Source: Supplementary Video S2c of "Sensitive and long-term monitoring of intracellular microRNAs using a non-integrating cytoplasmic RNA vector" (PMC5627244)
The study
The authors build Sendai virus-based RNA vectors (SeVdp) carrying fluorescent reporters that respond to chosen microRNAs, and use them to follow microRNAs in living cells while cell identity is being reprogrammed.

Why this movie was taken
It is the control for a movie made with a miR-124 sensor. Mouse embryonic fibroblasts were co-infected with SeVdp(ABMN), which carries ASCL1, BRN2, MYT1L and NEUROD1 to induce direct neuronal conversion, and SeVdp-scrT. SeVdp-scrT expresses EGFP with four copies of a scrambled sequence in its 3' UTR, in place of the miR-124 target sites, and Keima-Red as an internal reference. Only the EGFP channel is shown here (green, single panel); Keima-Red is in a separate video. Time-lapse fluorescence microscopy; the printed clock (days:hours:min:s) runs from 0 to about 5 days 19.5 h over 54 frames, about 2.6 h apart on average. The paper does not say how clock zero relates to infection. Printed scale bar 100 µm.

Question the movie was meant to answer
With a reporter that has no miR-124 target sites, how do EGFP signal, its location and cell shape behave over time in cells given the conversion factors?

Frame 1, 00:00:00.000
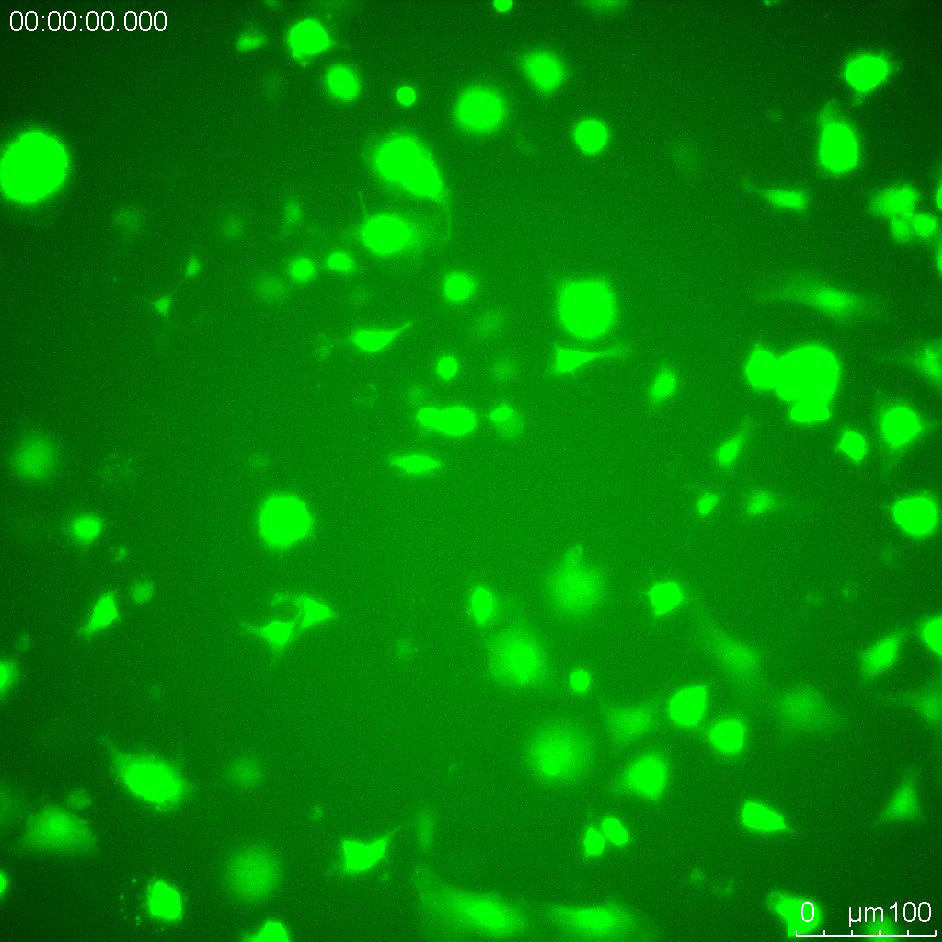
These mouse embryonic fibroblasts carry two Sendai virus-based RNA vectors, which replicate and are transcribed in the cytoplasm without integrating into the genome. One supplies ASCL1, BRN2, MYT1L and NEUROD1, transcription factors that act in the nucleus to switch on neuronal genes. The other makes EGFP mRNA with a scrambled sequence in its 3' UTR. In neurons, miR-124 normally guides Argonaute to matching mRNAs and silences them; this mRNA offers it no designed site, so EGFP should persist even if conversion raises miR-124. The control therefore tests whether conversion, vector loss or cell death alone dims the reporter.

At clock zero the vector is already expressing, since many cells are filled with EGFP, so infection came earlier. Brightness varies widely between cells, probably reflecting differences in vector replication and cell thickness; the brightest are saturated, so further rises there would be hidden. EGFP spreads diffusely through cell bodies, as expected for a freely soluble protein. Some cells are broad or spindle-shaped like fibroblasts, others compact and angular with short tapering ends, and a few have thin extensions near the upper middle. Those are not enough to call neurites. Many cells are round, which could mean division, stress, loose attachment or death; some also lie out of focus.

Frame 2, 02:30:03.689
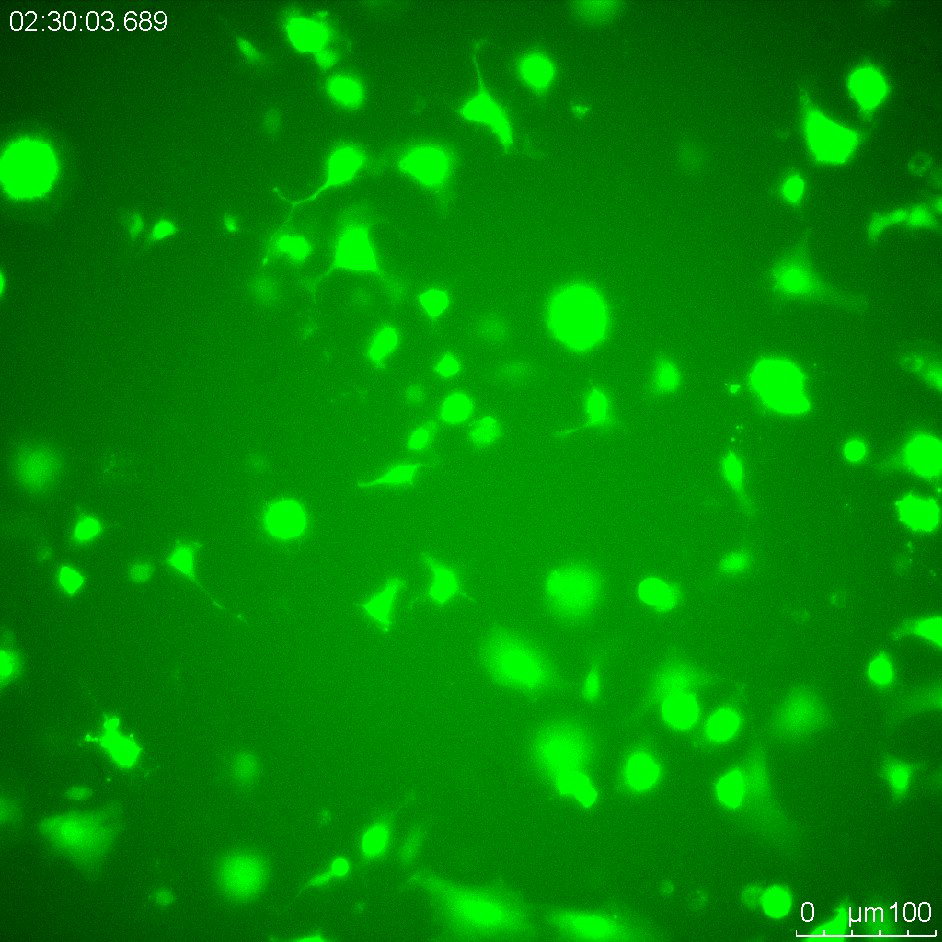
Over 2.5 h these cells remodel quickly while keeping the reporter on. EGFP still fills many cell bodies to saturation, so there is no visible general loss of expression, as expected without a designed miR-124 site, though it is too early to test resistance to silencing.

Several cells in the upper half now have compact bodies with thin processes, one of them forked, and a cell at mid-left trails a fine strand more than 50 µm long. Soluble EGFP fills these extensions, so they contain cytoplasm. Neurites start as actin-rich protrusions stabilised by microtubules, and the conversion factors may be driving this; a migrating fibroblast leaving its tail attached would look similar, and shape alone cannot decide.

Many cells have moved too far to match individually. Others stay round in place, including the large central one. Small bright fragments and faint, hollow-looking bodies on the right suggest some cells are shedding material or dying.

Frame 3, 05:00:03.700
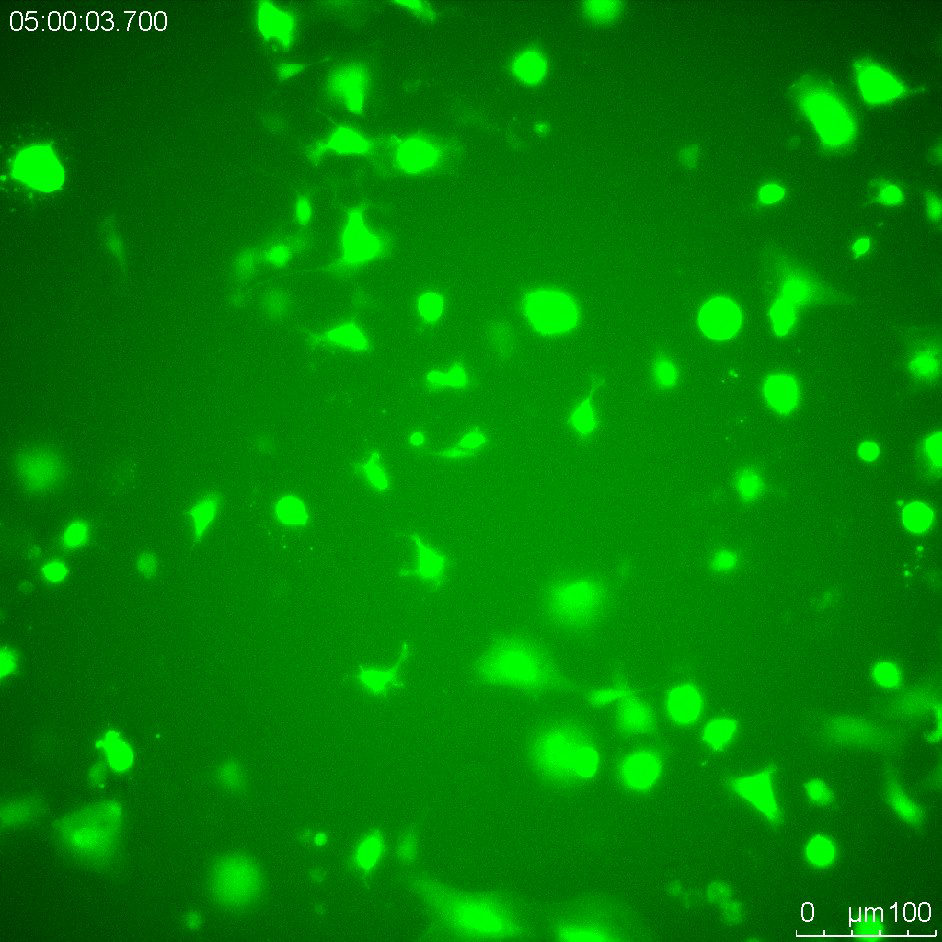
Processes are being withdrawn and rebuilt within hours, which looks more like motile, unsettled cells than stable neurites. The forked extension near the upper middle and the long strand at mid-left are gone. A small cell below the large central one, probably the same cell as before, now points its process up rather than down and to the left. Persistent microtubule-supported neurites would usually outlast 2.5 h, so this weakens the neurite reading without ruling out early conversion.

Rounding is reversible for some cells: a round cell at upper right now looks angular with a pointed tip, and a triangular cell at lower right may be a nearby round one that has spread. The large cell at the left edge has instead shrunk amid bright specks, probably shed blebs or fragments, suggesting injury or death. Right of centre, a lumpy cell is replaced by a smaller one with a new round cell nearby; division, separation of overlapping cells, or arrival all fit.

EGFP remains bright and diffuse in most cells.

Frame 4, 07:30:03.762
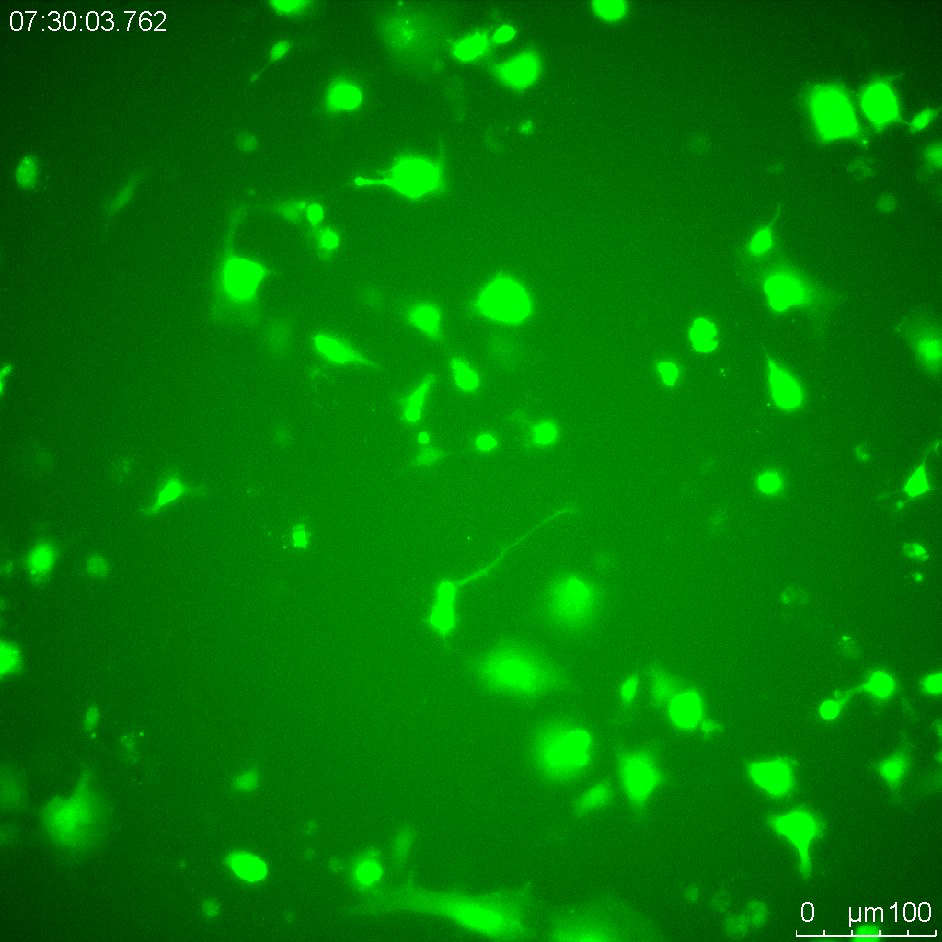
Some cells can now build a long, thin process, while others die and dim for reasons unrelated to microRNA. Just below centre, a compact cell bears a slender process about 100 µm long, filled with soluble EGFP to its tip. If it belongs to the short-spiked cell nearby, its body moved only about 35 µm, so a trailing tail explains it poorly. Outgrowth of roughly 40 µm/h is within growth-cone speeds reported elsewhere, making this the best neurite candidate so far. Its identity is uncertain, though, and it must persist to count.

Death now looks likelier at the left edge: a small, dim, speckled remnant sits where the large shrinking cell was. Keima-Red, made by the same vector, stays saturated in this remnant in the companion recording, so simple leakage fits poorly. EGFP is more likely quenched or degraded: it quenches in mildly acidic conditions (PMC11024195), whereas Keima-Red resists proteolysis in acidic compartments (PMC7279612). Right of centre, a smooth round cell has become smaller and lobed, suggesting apoptotic blebbing, yet the round cell below it has become teardrop-shaped. Most intact cells remain bright, but the area of saturated EGFP is already about two-fifths below its value at clock zero.

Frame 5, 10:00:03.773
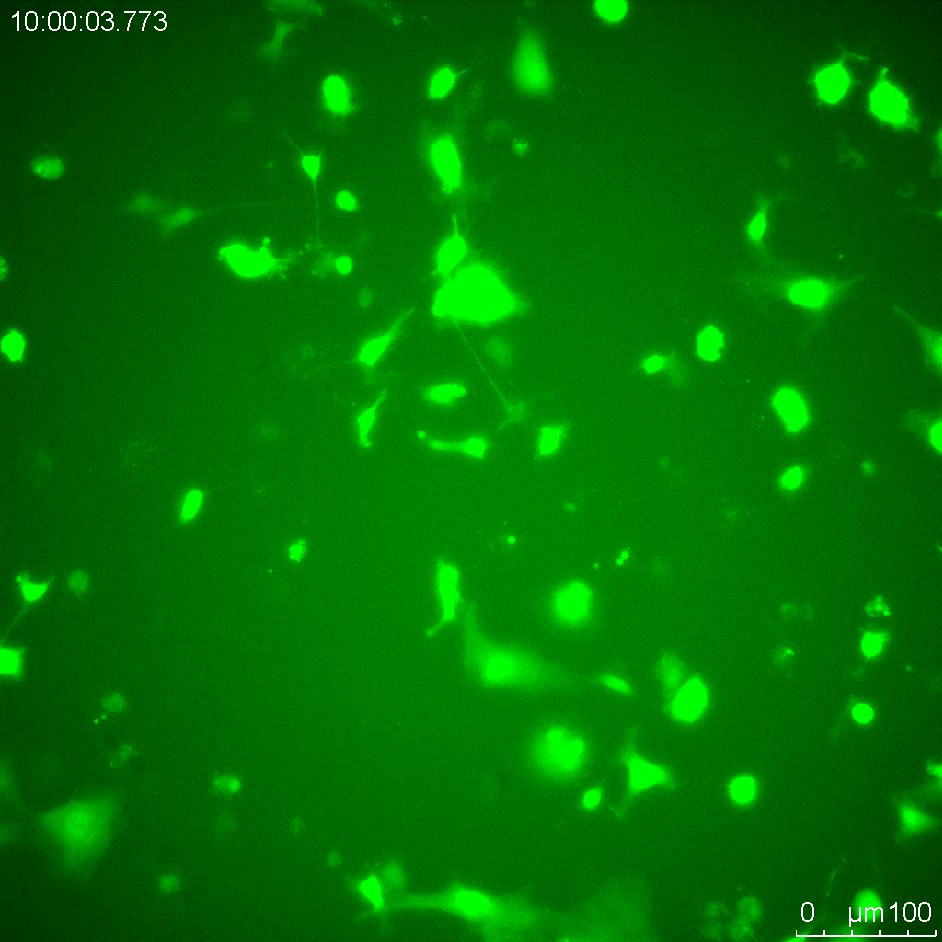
These cells are still testing extensions rather than keeping them. The best neurite candidate, just below centre, has lost its 100 µm process, leaving a compact body with a short stub on the opposite side, so it fails the persistence test. Withdrawal would need loss of tip adhesion or of microtubule support, though breakage is possible.

Elsewhere, a small triangular cell at upper left bears two hair-thin processes, the longer about 50 µm. Another fibre, about 75 µm long, emerges beneath the enlarged central cell and ends in a splayed tip resembling a growth cone. It may belong to that cell, which has spread or overlaps a neighbour, or to the cell touching it; a retraction fibre is also possible.

The broad cell at upper left has pulled in its thin skirt and become ragged and blebbed, suggesting contraction or injury. The lobed cell right of centre remains intact and bright, weakening my apoptosis reading. EGFP persists in most cells.

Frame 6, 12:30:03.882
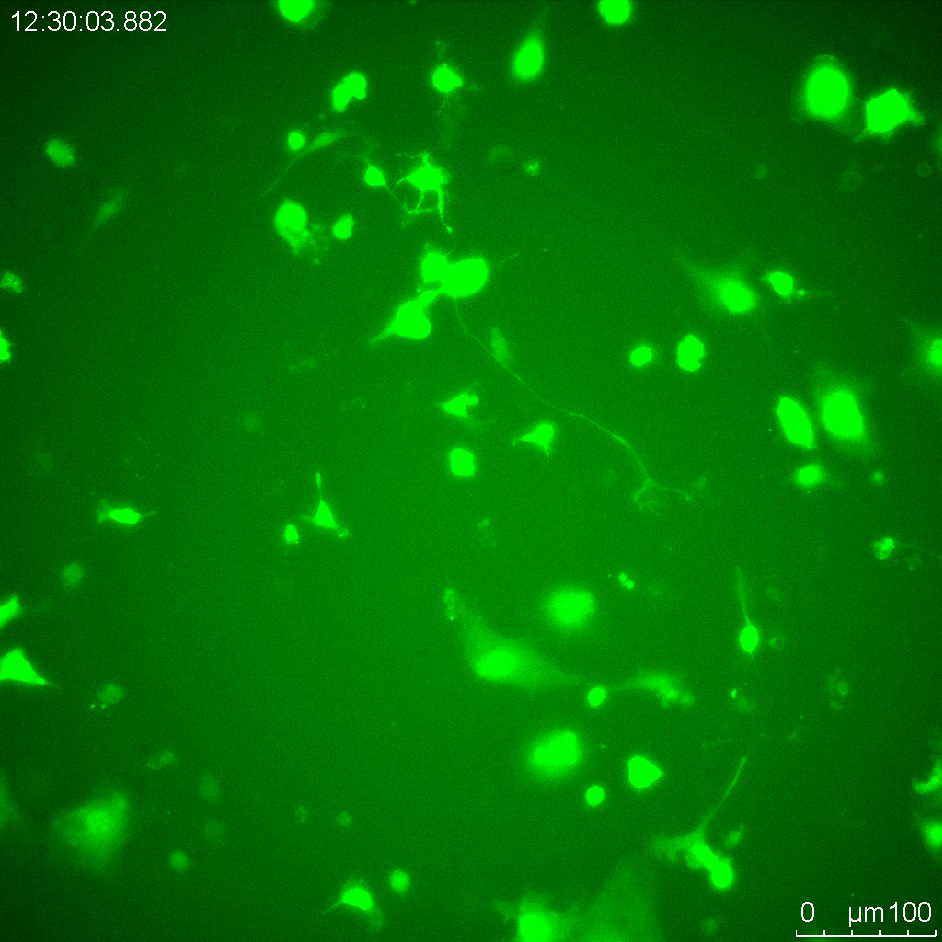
One cell is now sustaining neurite-like growth. The fibre from the central cluster has persisted and lengthened from about 75 to over 200 µm, while its base moved only about 20 µm. Its tip advanced over 100 µm, roughly 40–55 µm/h, and now forks like a branching growth cone. Tip advance argues against the retraction fibre I considered earlier. Probably microtubules extend behind an actin-driven tip that pulls on the substrate. EGFP fills the fibre but does not prove neuronal identity.

The cluster has resolved into three bodies, readily explained by the former large cell contracting and its two neighbours shifting. The fibre meets the large cell's lower edge, making that its likeliest source.

Above, a cell now bears several branched processes, a more neuron-like form, although arborised retraction is possible. A small cell beside it, perhaps the earlier two-fibred one, extends a strand to them. EGFP stays bright in all these cells, consistent with a reporter lacking miR-124 sites, but miR-124 itself is not measured here.

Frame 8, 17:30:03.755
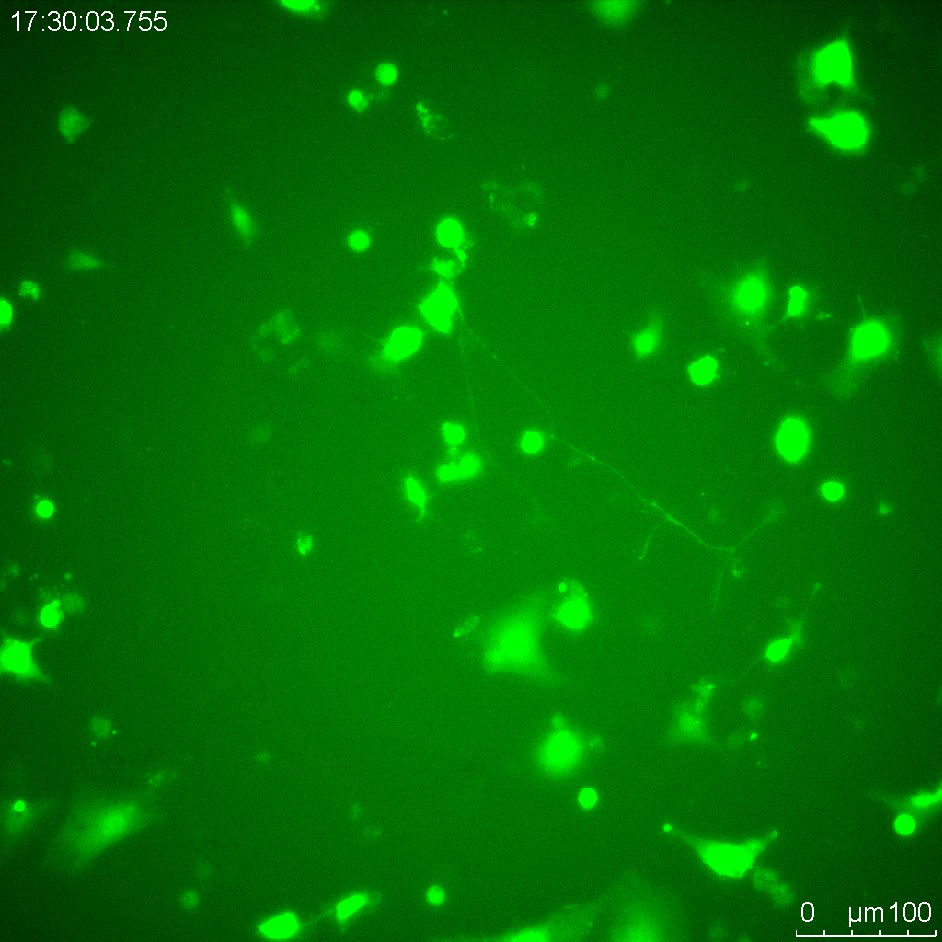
The neurite-like fibre from the central cluster is persisting for hours, growing and branching, which strengthens the case for conversion. First it advanced as a single tip, resolving the earlier fork; then that tip split into two thin arms of about 45 µm each, while a side branch of about 30 µm appeared further back. Now roughly 300 µm long, it fits a growth cone dividing, with microtubules probably invading both arms. A second, fainter fibre, at least 100 µm long, has emerged beside it. Both converge near the angular middle cell, now the likeliest source; the cells rearranged too much to confirm the large cell I favoured.

The branched cell above no longer shows its arbor. A round cell with ragged fragments lies nearby, so retraction or damage is plausible, and I was too quick to call it more neuron-like. At lower right, a long-tailed cell has become a broad two-armed one, more like motile remodelling.

EGFP remains bright in most intact bodies; the fibres look dim probably because they hold little cytoplasm.

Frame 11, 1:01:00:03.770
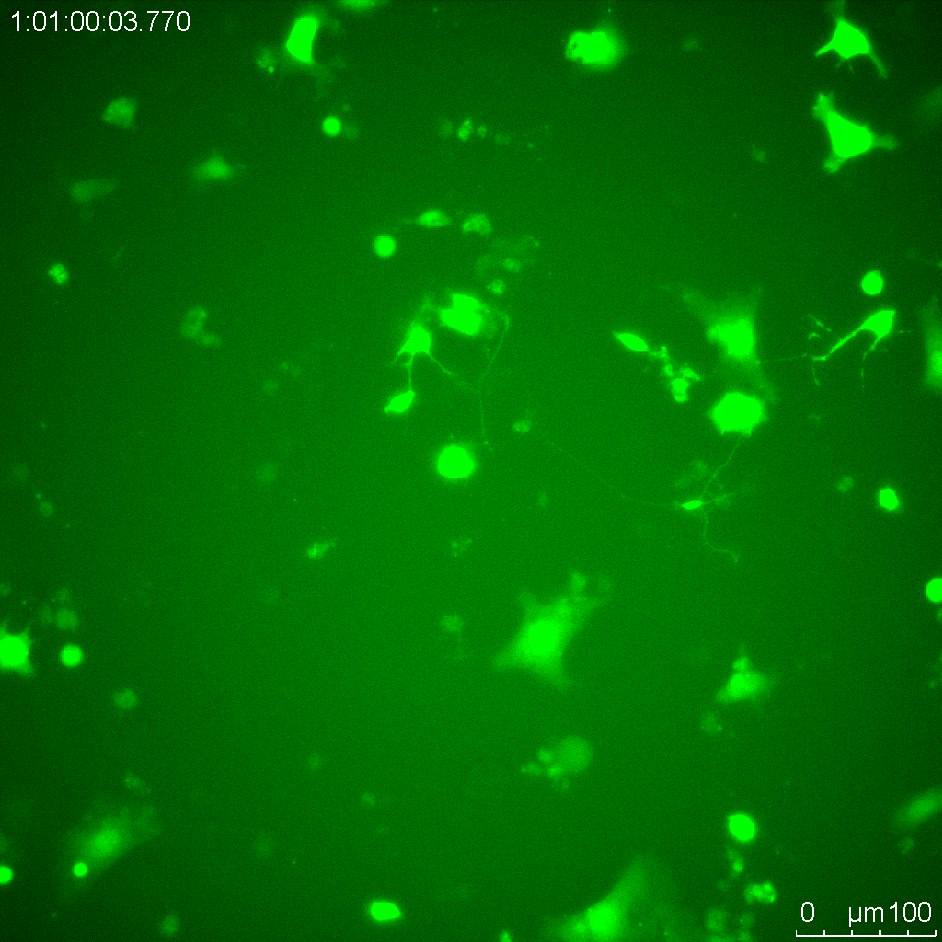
The conversion-factor cells are extending neurite-like processes while selecting among them. Along the persistent fibre, one arm of the split tip roughly doubled to about 90 µm, then disappeared while the leading end took a new course. That end later drew back about 60 µm. This looks like growth cones competing, with unstabilised arms collapsing. A bright spindle-shaped swelling now sits along the fibre, with several branches radiating from it. One reaches a polygonal cell, though contact is unproven. The swelling may be a pooled cytoplasmic varicosity or a small cell.

At the right, a compact cell with one blunt process has become slender and branched within 2.5 h, its finest strand reaching about 90 µm. In the central cluster, a small multipolar cell also bears several processes, supporting conversion in more than one cell.

Others die: a round cell right of centre became lobed, then broke into beads, as in apoptosis. Another, below the broad central cell, fragmented and lost EGFP while its Keima-Red stayed bright, which fits quenching or breakdown of EGFP in a dying cell better than leakage of both proteins. The process-bearing cells stay bright, as expected without miR-124 sites.

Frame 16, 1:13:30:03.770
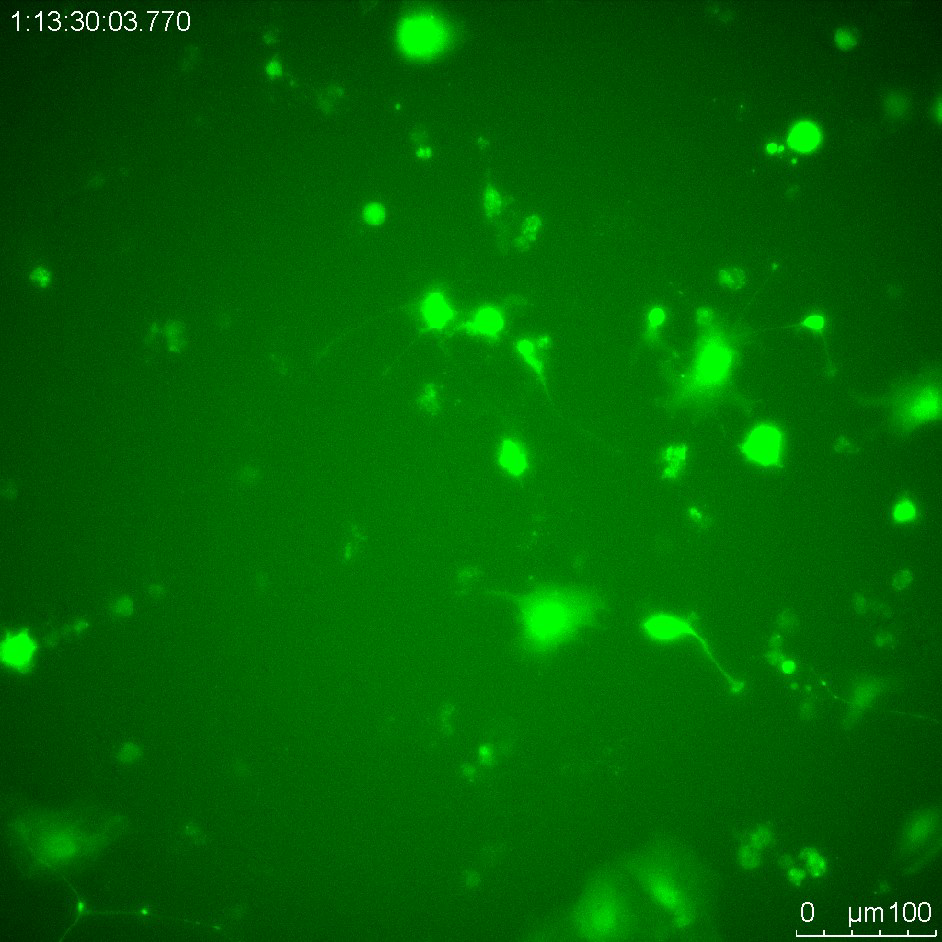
These cells keep making neurite-like processes, but few survive. The slender branched cell at the right withdrew its arms within 2.5 h, rounded up and broke into dim fragments, probably by apoptosis. At clock 1:03:30 a straight process at least 180 µm long, with a swollen tip, had entered from the lower edge, an advance above 70 µm/h; 2.5 h later it was gone. The multipolar cell and long fibre of the central cluster are also lost, although new thin processes have emerged there.

The swelling on that fibre moved while carrying its own 60 µm process before shrinking to a remnant; I now favour a small cell, so the fibre may not have come from the cluster alone.

Below the broad central cell, a compact cell arrived as the straight process vanished, perhaps its owner pulled in along it. Apparently the same cell then pushed out a process, and its body moved about 95 µm roughly the same way within 2.5 h. It now extends a 65 µm process with a splayed tip. This resembles leading-process migration in young neurons, where microtubules and myosin bring the nucleus forward.

Fine beaded fibres near the lower edges could bear varicosities or be degenerating. Broad, fibroblast-like cells persist, suggesting incomplete conversion. EGFP fades mainly in fragmenting cells.

